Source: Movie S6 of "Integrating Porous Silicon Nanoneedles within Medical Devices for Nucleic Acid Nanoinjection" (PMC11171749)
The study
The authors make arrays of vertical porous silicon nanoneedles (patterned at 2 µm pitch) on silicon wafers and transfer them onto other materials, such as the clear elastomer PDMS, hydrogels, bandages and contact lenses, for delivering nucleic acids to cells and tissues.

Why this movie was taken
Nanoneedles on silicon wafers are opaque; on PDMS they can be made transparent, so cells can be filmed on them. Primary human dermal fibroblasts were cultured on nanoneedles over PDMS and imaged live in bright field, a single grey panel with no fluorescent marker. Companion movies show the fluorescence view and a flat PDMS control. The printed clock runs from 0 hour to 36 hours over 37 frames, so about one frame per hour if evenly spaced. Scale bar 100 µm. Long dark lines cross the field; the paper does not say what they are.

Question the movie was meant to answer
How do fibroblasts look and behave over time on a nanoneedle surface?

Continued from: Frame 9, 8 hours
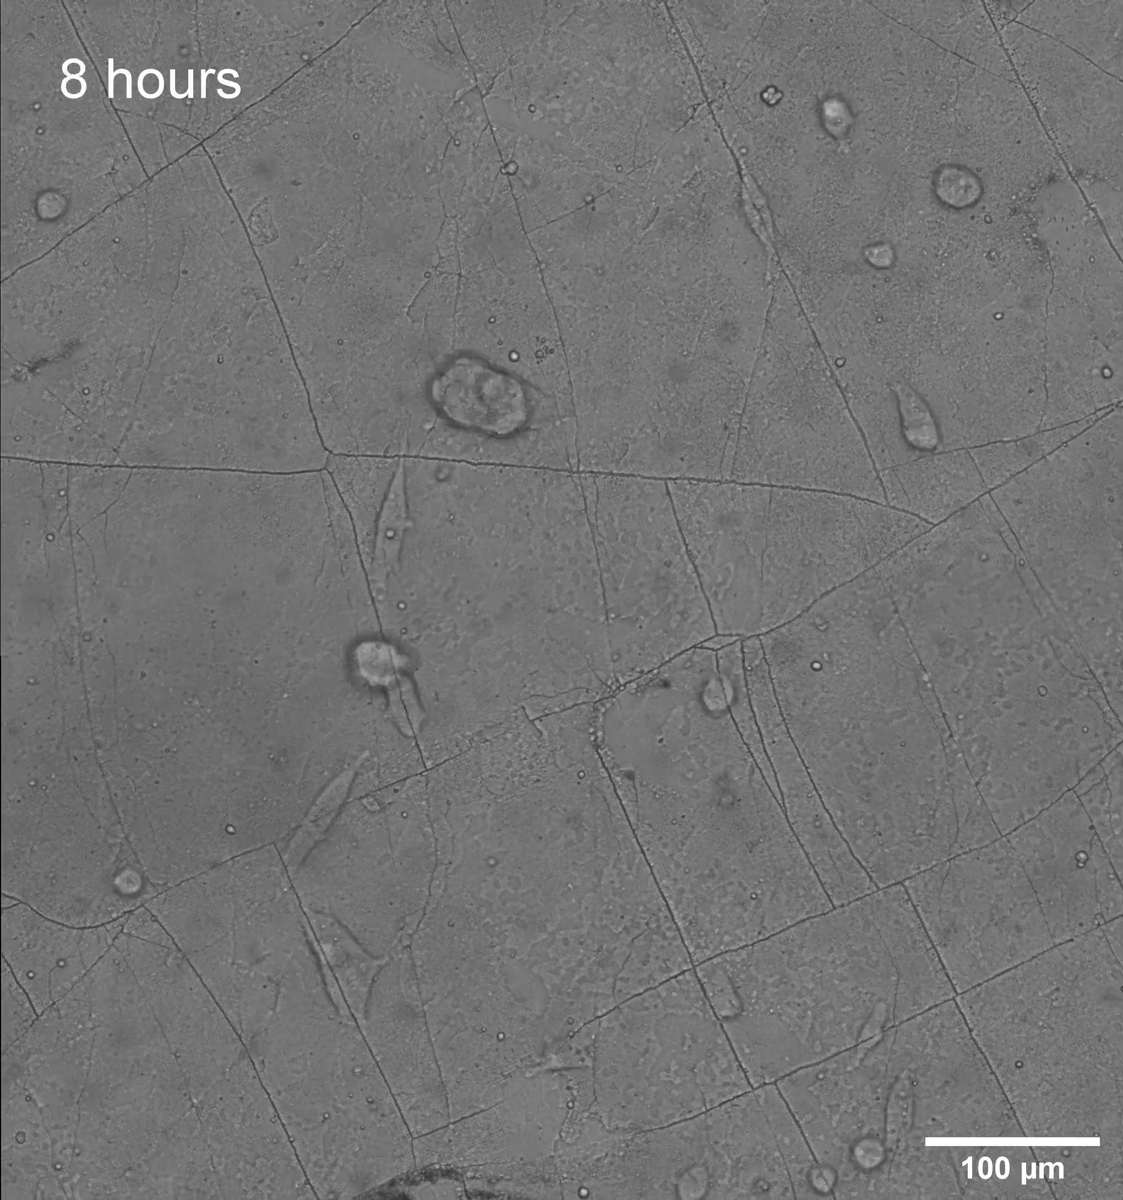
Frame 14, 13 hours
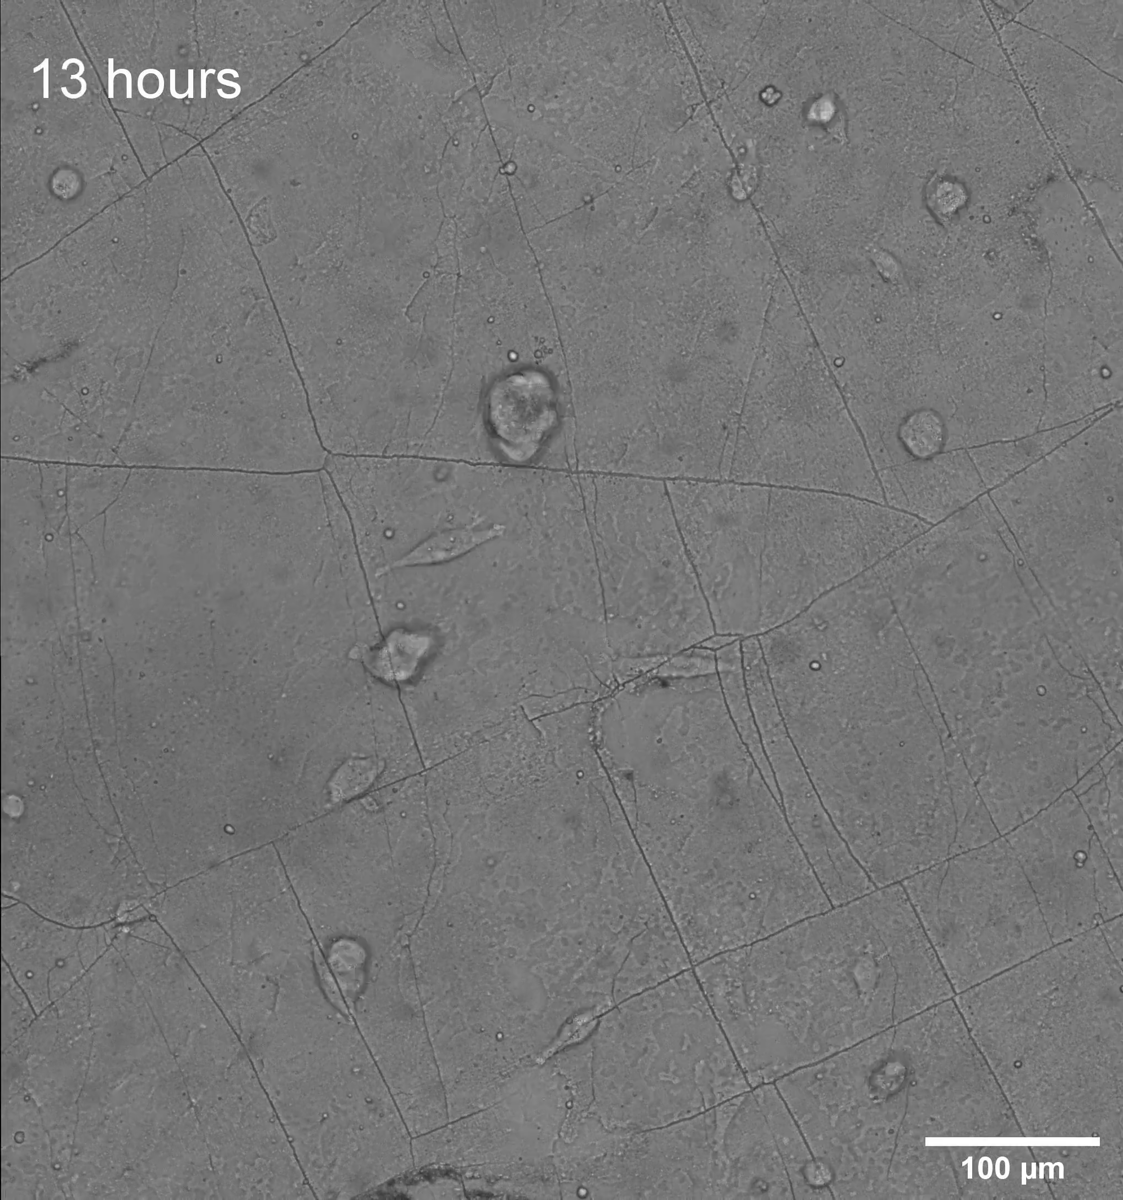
The single fibroblasts keep crawling in stretch-and-snap cycles, so their grip works but does not last. The former junction spindle shortens, stretches to about 100 µm by 11 hours, then by 12 hours draws its body into the upper end as the lower end lets go, and re-extends in a new direction. Despite all this it is only about 30 µm from where it began. The cell on the parallel lines respreads as a thin spindle at the line junction.

Heaped cells behave differently. The large cluster stays compact while drifting, and the pair below repeatedly elongates and re-forms one lump, its flat member drawn in. At lower right a sphere and its spread neighbour overlap by 9 hours and have drawn into one compact body by 10. Probably cohesion and contraction are outcompeting adhesion to the needles.

The teardrop cell at right has been round since 9 hours, unusually long for normal mitosis, so weak attachment or damage is likelier. The cell elongated along the upper-right line rounded up there and has only partly respread, weakening my hint of guidance. No clear division is visible.

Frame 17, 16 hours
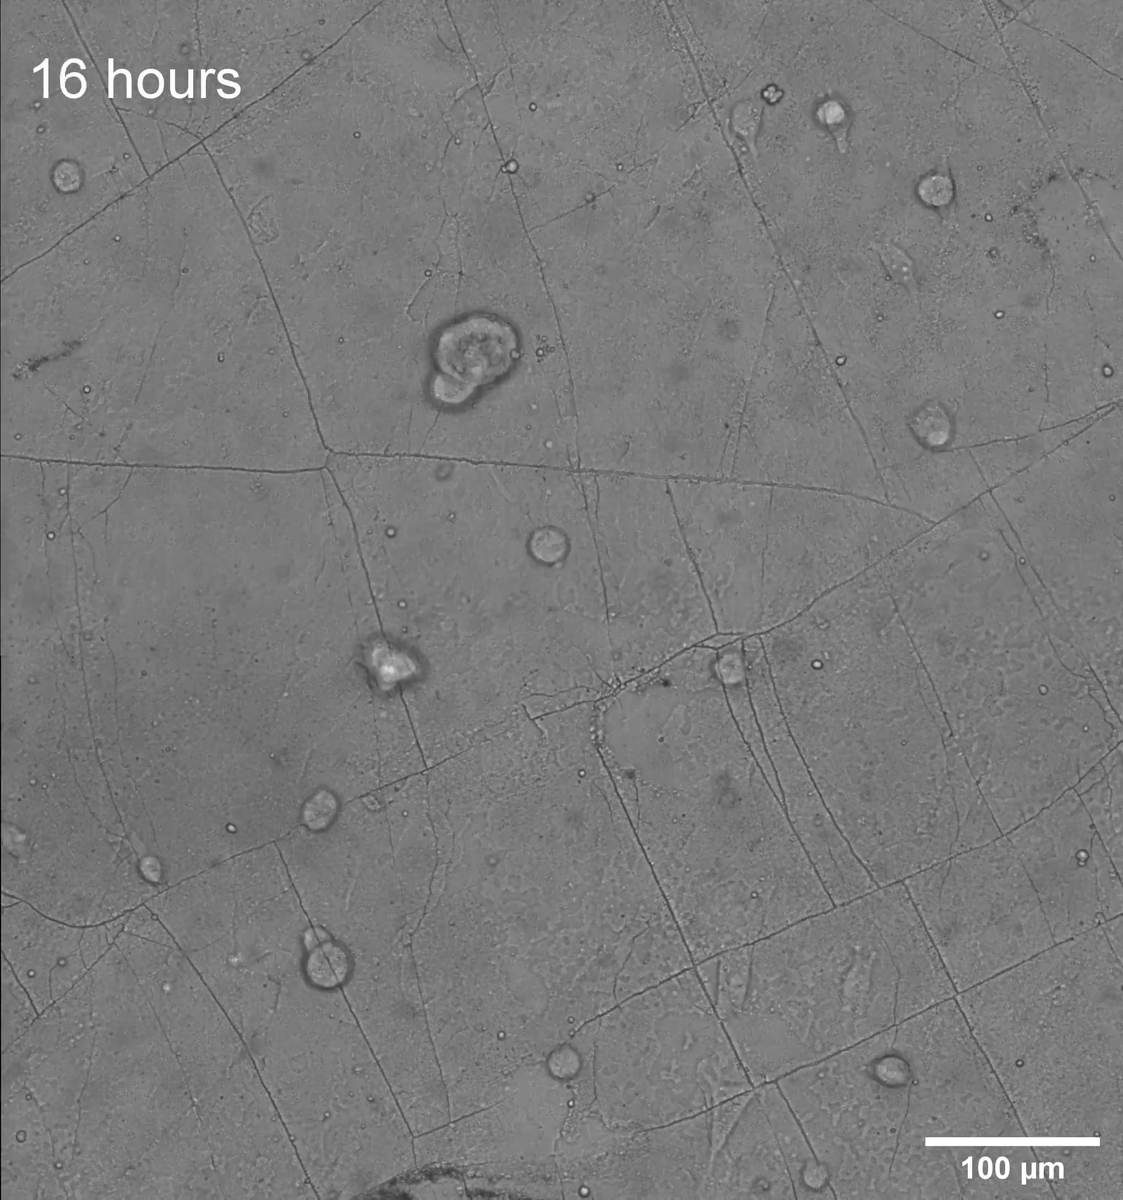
Several fibroblasts let go and round up almost together. The spindle left of centre stretches from about 75 to 100 µm by 14 hours, then by 15 hours is a smooth 23 µm sphere at its upper end, so the lower end released first. The parallel-line cell retracts in the same hour, as do two along the lower-left line; the bottom spindle follows by 16 hours. With no daughter pairs visible, myosin contraction overcoming weak adhesions is likelier than near-simultaneous mitosis, though that stays open. A shared disturbance is possible, but thin, flat cells at lower right become more extended meanwhile, so grip is not failing everywhere.

The large cluster flattens and throws out pointed arms on opposite sides at 15 hours, then reseals and jumps about 40 µm in the next hour, this time toward its upper-left arm. Its far-side anchors probably released first. The pair below rounds up with a small attached lobe, while the right-hand cell remains rounded.

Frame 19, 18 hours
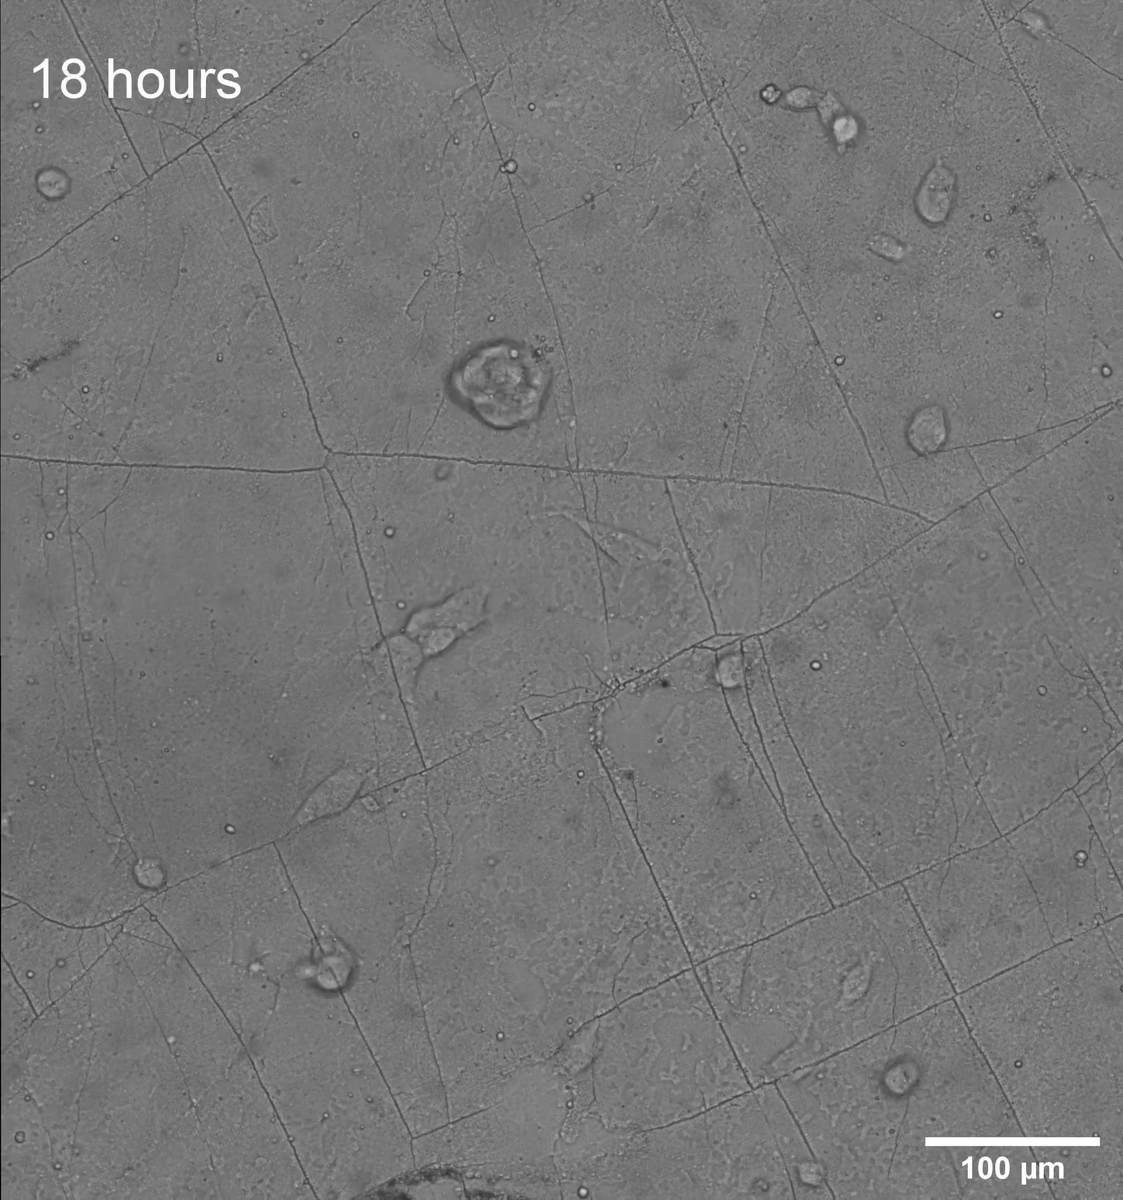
Several fibroblasts that let go by 16 hours re-attach and spread again, so their rounding was reversible loss of grip. The 23 µm sphere below the large cluster becomes a teardrop trailing a thin process by 17 hours, then a very thin cell about 70 µm long by 18 hours. The cells along the lower-left line and near the bottom also respread, each apparently as one cell. That argues against mitosis as the cause of the near-synchronous rounding, probably with renewed integrin anchorage and actin protrusion driving recovery.

The bright heap on the steep line opens into flat bodies with firm edges and shifts about 35 µm toward the upper right. Two or three cells can be made out, so surface adhesion can sometimes overcome cohesion; a hidden division remains possible.

The large cluster does the opposite, absorbing its side lobe and staying heaped while drifting about 20 µm down and right. Recovery is uneven: the parallel-line, far-upper-left and right-hand cells remain compact.

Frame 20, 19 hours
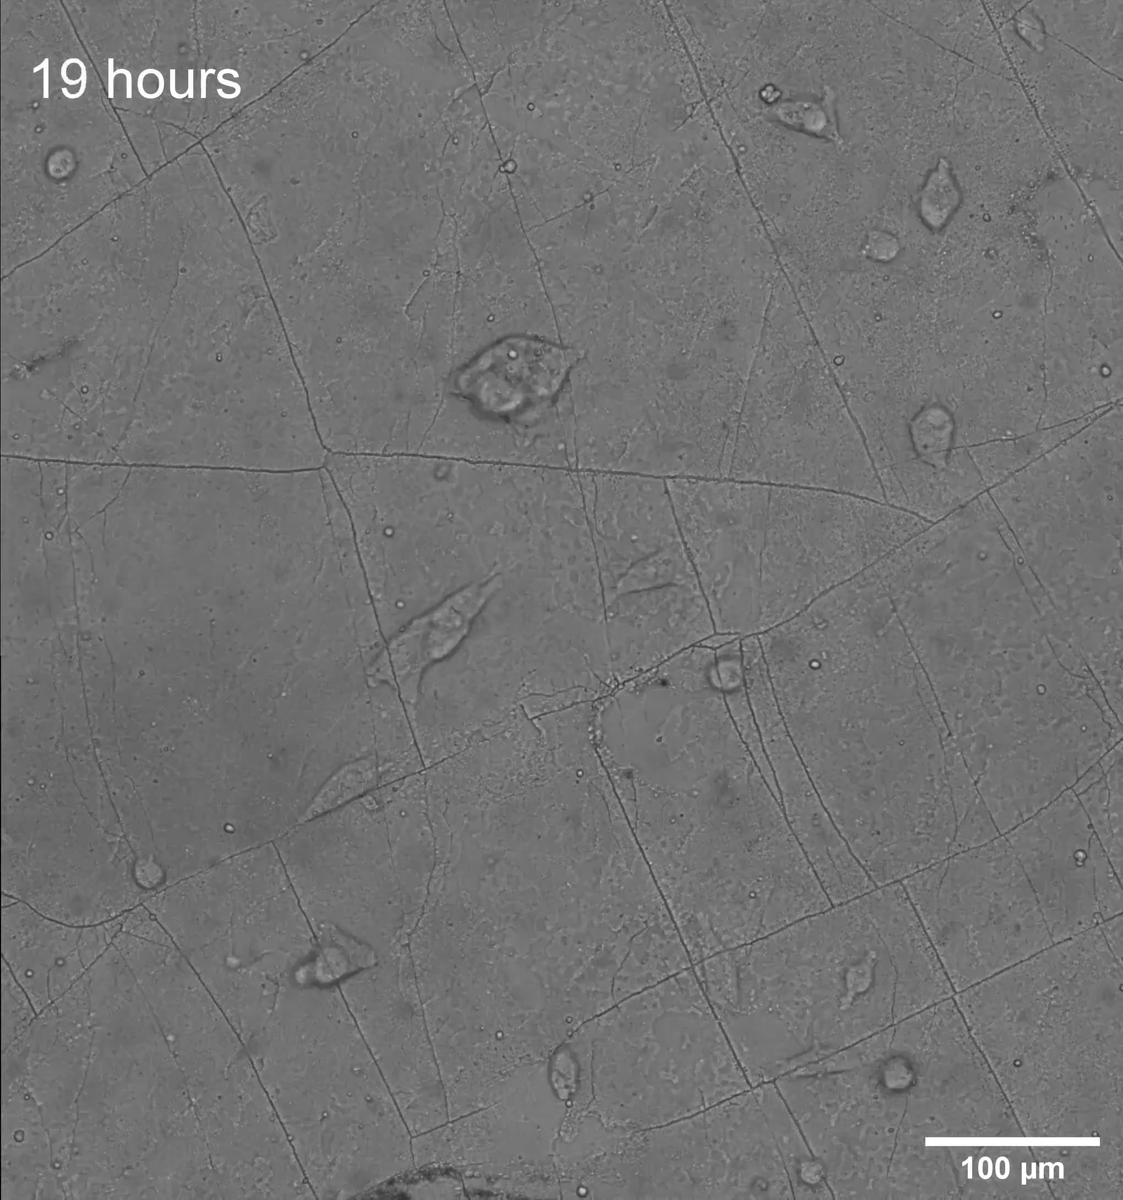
The large cluster is regaining grip. From a rounded heap about 58 µm across, it has pulled into an angular body about 74 µm long, with one corner reaching the nearby line and a thin fringe along its lower edge. Its centre barely moves, so anchorage on opposing sides probably balances its myosin tension; earlier spreads did not last, so whether this one will is open.

The bodies on the steep line have drawn into one shared spindle about 100 µm long. They probably remain joined while pulling along a common axis, showing that spreading need not mean separating. The thin cell below the cluster has withdrawn its upper-left process, shortened and broadened, and advanced roughly 30 µm to the right, which marks that process as its rear.

The lower-left heap also flattens and extends a pointed arm. Recovery is not universal: the flat bottom cell has contracted to an oval, a small upper-right cell has rounded, and the parallel-line cell remains round.

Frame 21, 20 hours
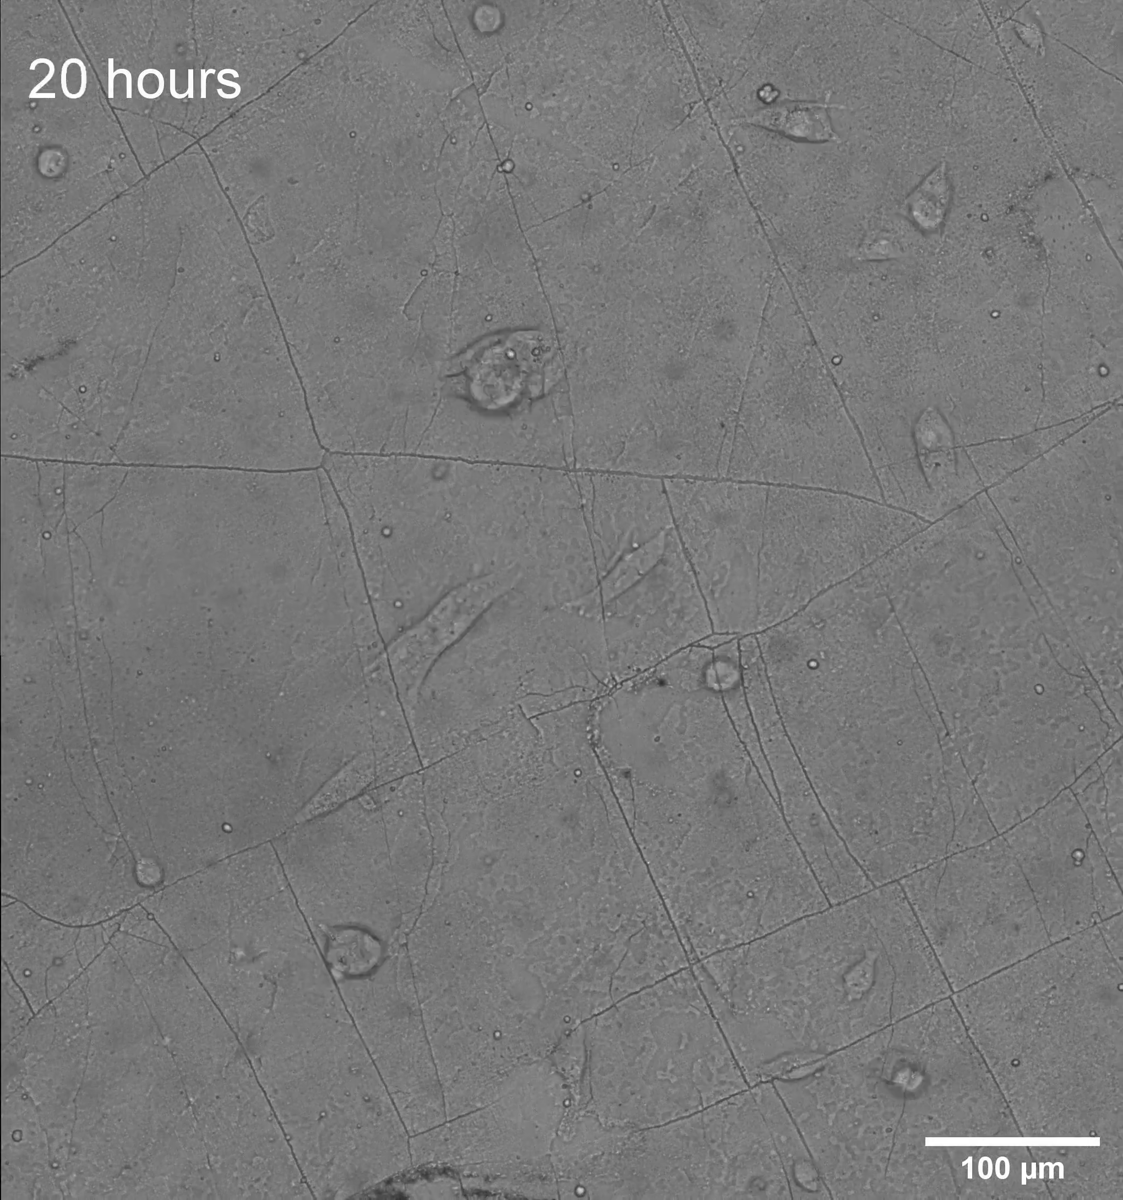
Grip is now winning in most of the fibroblasts. The right-hand cell, compact for most of the time since 9 hours, narrows and sends a tail toward the line below, reaching about 46 µm. It is therefore alive and able to attach, so my suggestion of damage now looks weaker. The small upper-right cell and the bottom oval also flatten into pointed forms, while the joined spindle on the steep line thins and smooths, probably as its adhesions spread the load. The cell beyond it re-extends toward the lower left to about 75 µm, so the end I called its rear is not fixed.

The large cluster becomes two-tiered: a domed core inside a flatter margin, with short spikes on the left. Its right corner has let go, so the 19-hour spread held only in part. The lower-left heap instead rounds up, shifting toward its former arm, and the parallel-line cell stays spherical. No division is visible.

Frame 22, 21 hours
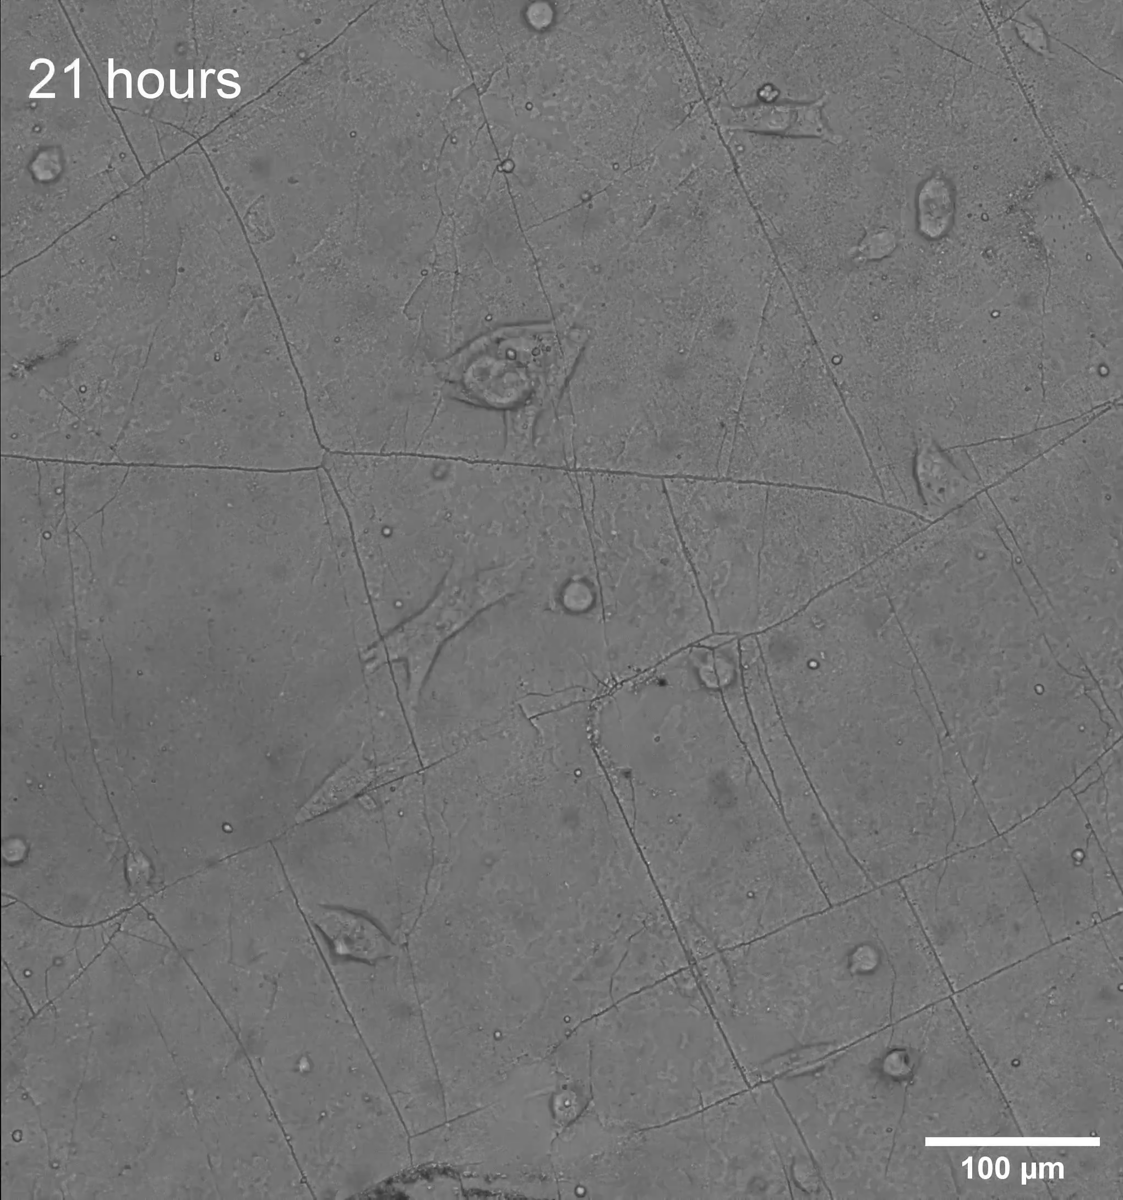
Grip is being gained in some fibroblasts and lost in others, so my 20-hour view that it was winning in most cells was premature. The large cluster keeps its domed core in place while its margin flattens outward to about 85 µm across, regaining a right-hand corner and sending a new leg downward. Probably new adhesions at several points now balance myosin tension. The joined cells on the steep line likewise pull from several feet, with taut, inward-curving edges between them. The lower-left heap reopens into a pointed form, and the right-hand cell broadens to the line below it.

The neighbouring 75 µm spindle has instead snapped into a sphere about 20 µm wide near its lower-left end. Its upper-right end therefore released, while the newly extended end probably held. Mitotic rounding remains possible, but no daughters are visible. A small lower-right cell rounds too, and the large upper-right cell loses its points, becoming a smooth oval.

